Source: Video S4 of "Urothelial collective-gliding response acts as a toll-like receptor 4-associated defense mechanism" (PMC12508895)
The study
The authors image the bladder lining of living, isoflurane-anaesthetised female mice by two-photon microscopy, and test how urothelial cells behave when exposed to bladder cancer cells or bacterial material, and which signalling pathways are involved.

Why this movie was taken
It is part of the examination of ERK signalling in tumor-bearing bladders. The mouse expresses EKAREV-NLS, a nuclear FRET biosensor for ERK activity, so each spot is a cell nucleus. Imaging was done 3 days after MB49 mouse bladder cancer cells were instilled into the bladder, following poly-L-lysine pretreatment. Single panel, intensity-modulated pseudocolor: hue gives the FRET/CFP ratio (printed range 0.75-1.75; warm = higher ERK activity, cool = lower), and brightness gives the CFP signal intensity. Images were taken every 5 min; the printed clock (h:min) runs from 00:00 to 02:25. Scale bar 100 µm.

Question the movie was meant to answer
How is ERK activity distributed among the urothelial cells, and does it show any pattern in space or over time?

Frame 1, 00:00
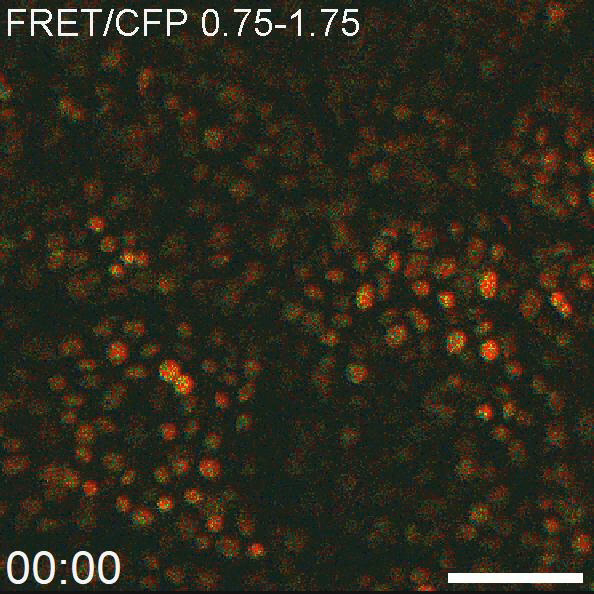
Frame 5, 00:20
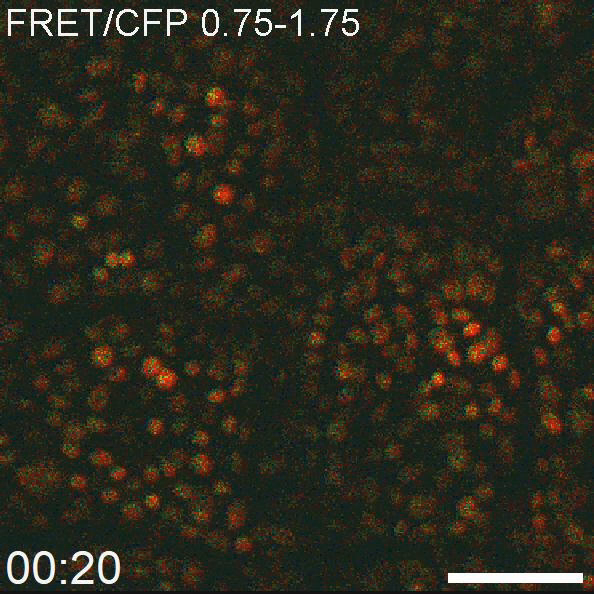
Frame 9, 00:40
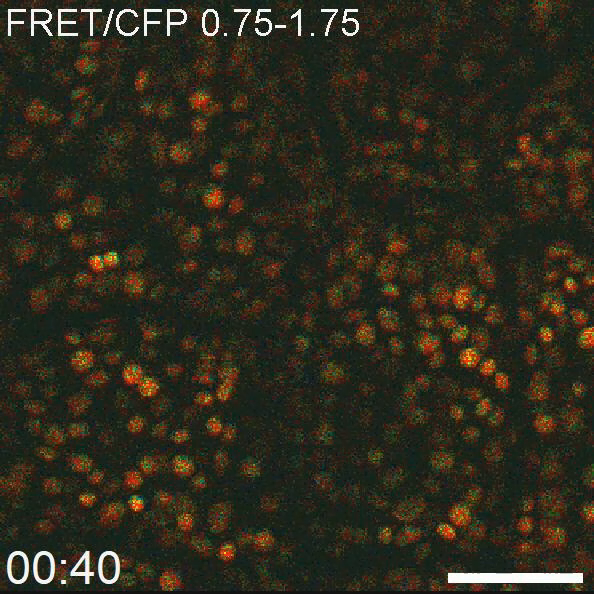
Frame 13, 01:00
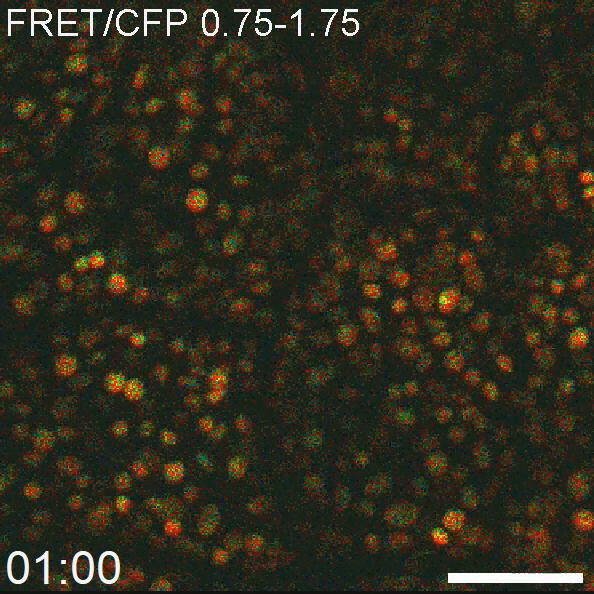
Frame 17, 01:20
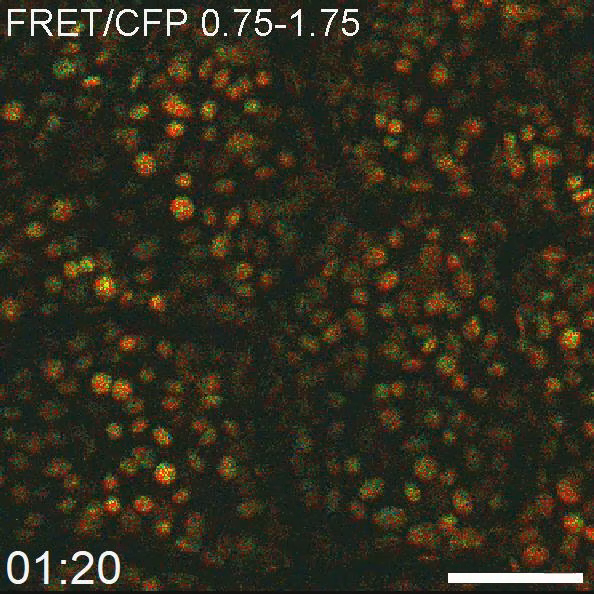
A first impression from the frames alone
Urothelium glides as a sheet over a nearly fixed bed while ERK stays high, with no resolved travelling wave. Seen: nuclei move leftward about 60 µm in 145 min and mostly keep their neighbours, while the lanes and one slender lane nucleus move only a few µm. FRET/CFP stays near the top of the display range and no front crosses the field. Known: in cultured kidney epithelium, ERK waves can steer collective migration. Inference: ERK here may be a tonic, permissive state, with direction set by something else such as Src-family signalling, adhesion or a distant free edge. The near-saturated ratio display could hide shallow waves.

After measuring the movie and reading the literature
Bladder lining glides together without ERK waves
In one tumor-bearing mouse bladder the lining slides sideways as a coherent sheet of about 60 µm in under two and a half hours over nearly still vessel-like lanes, with ERK signalling reading high and no detectable ERK wave, which is what the source paper itself reports.

First, what could not be tested: this single field has no raw channels, no labelled vessels, no inhibitor and no view of a tissue edge, so cause and steering lie outside the movie.

The reader described a bladder lining that slides as a sheet over a nearly fixed bed while ERK stays high and no wave crosses. The pixels agree. Matching patches of nuclei with no assumed direction, 490 of 492 accepted patches move left; total travel is about 60 µm. In 38 of 38 close pairs followed for at least eight frames, spacing changed by less than 10 µm; longer retention is untested. Five of five dark lanes moved only 6-10 µm and the slender nucleus about 5 µm, so drift is a small part.

Decoded to an approximate ratio, the frame medians stay at 1.60-1.63 in all 30 frames. The best plane wave is about 0.003 ratio units, while injected waves of 0.5% return more than 0.006 in both axes and directions. The x value slightly exceeds its shuffles, but at movie length and 0.2% it is not a resolved front. For local bursts the result is less clean: the score is above the shuffle 95% level and below its maximum, and 3% bursts would be marginal. Two-tone rims in frames 19-26 accompany a channel offset change, not ERK.

Other movies help only with motion. The vehicle bladder and the dasatinib-treated bladder show no net displacement. The pre-dasatinib movie moves coherently but matched poorly and may include drift; Video S1 moves with weak order in my measure.

Tonic, permissive ERK is partly supported. The paper's inhibitors show Src or FAK block cutting speed over 70% with mild ERK loss, and MEK block removing most ERK elevation yet halving speed. ERK contributes to speed; 'permissive' and 'direction set elsewhere' remain inference.

None of the main finding is new. The source text reports migration over stationary endothelium, raised ERK and absent ERK waves, citing this movie and Figure S2; Figures 1 and S1 show the directional gliding. A review I opened describes dasatinib-sensitive, MEK-insensitive urothelial migration after laser wounding.

One unreported lead remains: the sheet slows from about 28 to 19 µm/h late with little ratio change, and local ratio does not predict local speed. With one field and changing depth it is weak; raw, depth-matched channels would decide it.

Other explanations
1. Stage or tissue drift: lanes move 5-10 µm against 60 µm for nuclei, so drift may be 10-15% of motion, not the cause. 0.02.
2. Changing focal depth: brightness rises over the movie, but one direction in 490 of 492 accepted tiles is not a focus effect. 0.03 for the motion; a possible contributor to late slowing.
3. Hidden ERK activity: plane waves of 0.5% or more are excluded within the searched range; bursts of about 3% or below, or irregular pulses, are not, and the burst score of 0.0555 is borderline. The paper's traces show no ordered propagation by eye. 0.15 for weak local bursts.
4. Colour rims in frames 19-26 as real ERK change: the channel offset changes at the same frames, so artefact (0.9).

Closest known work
PMC12508895 (source, opened) is the nearest: same movie, same gliding and no-wave conclusion. Left as new: only a numerical detection limit and an unconfirmed late slowing.
PMC6387119 (review, opened): laser-wounded urothelium where all cells migrated at 10 µm/h; MEK inhibitor blocked ERK in both tissues but migration only in epidermis; dasatinib slowed both; skin had ERK waves. Same Src emphasis; differs by wound trigger and by no MEK effect on bladder migration, whereas the source paper finds about 50%.
PMC5112504 (opened by keyword): ERK imaging of mouse urothelium under stretch; no gliding in the passages returned.
PMC4337632 (abstract only, not opened): ERK propagation in mouse skin. The authors' earlier bladder-wound paper (ref. 14) was not opened; the source says it saw no ERK waves.

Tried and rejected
Lane template matching on 10-frame means: dominated by moving nuclei, replaced by lane minima. Front-to-rear gradient: ratio rises weakly to the right, the rear (rho 0.03-0.27), but also rises with brightness (rho 0.14-0.43), and in Fig. S2B rear cells look low instead. Late colour shift as ERK change: coincides with channel offset. Weak x wave: about 0.2%, movie-length. Local burst: score between shuffle 95% and maximum, not claimed either way. Larger injected waves (5-20%) sometimes returned the wrong speed.

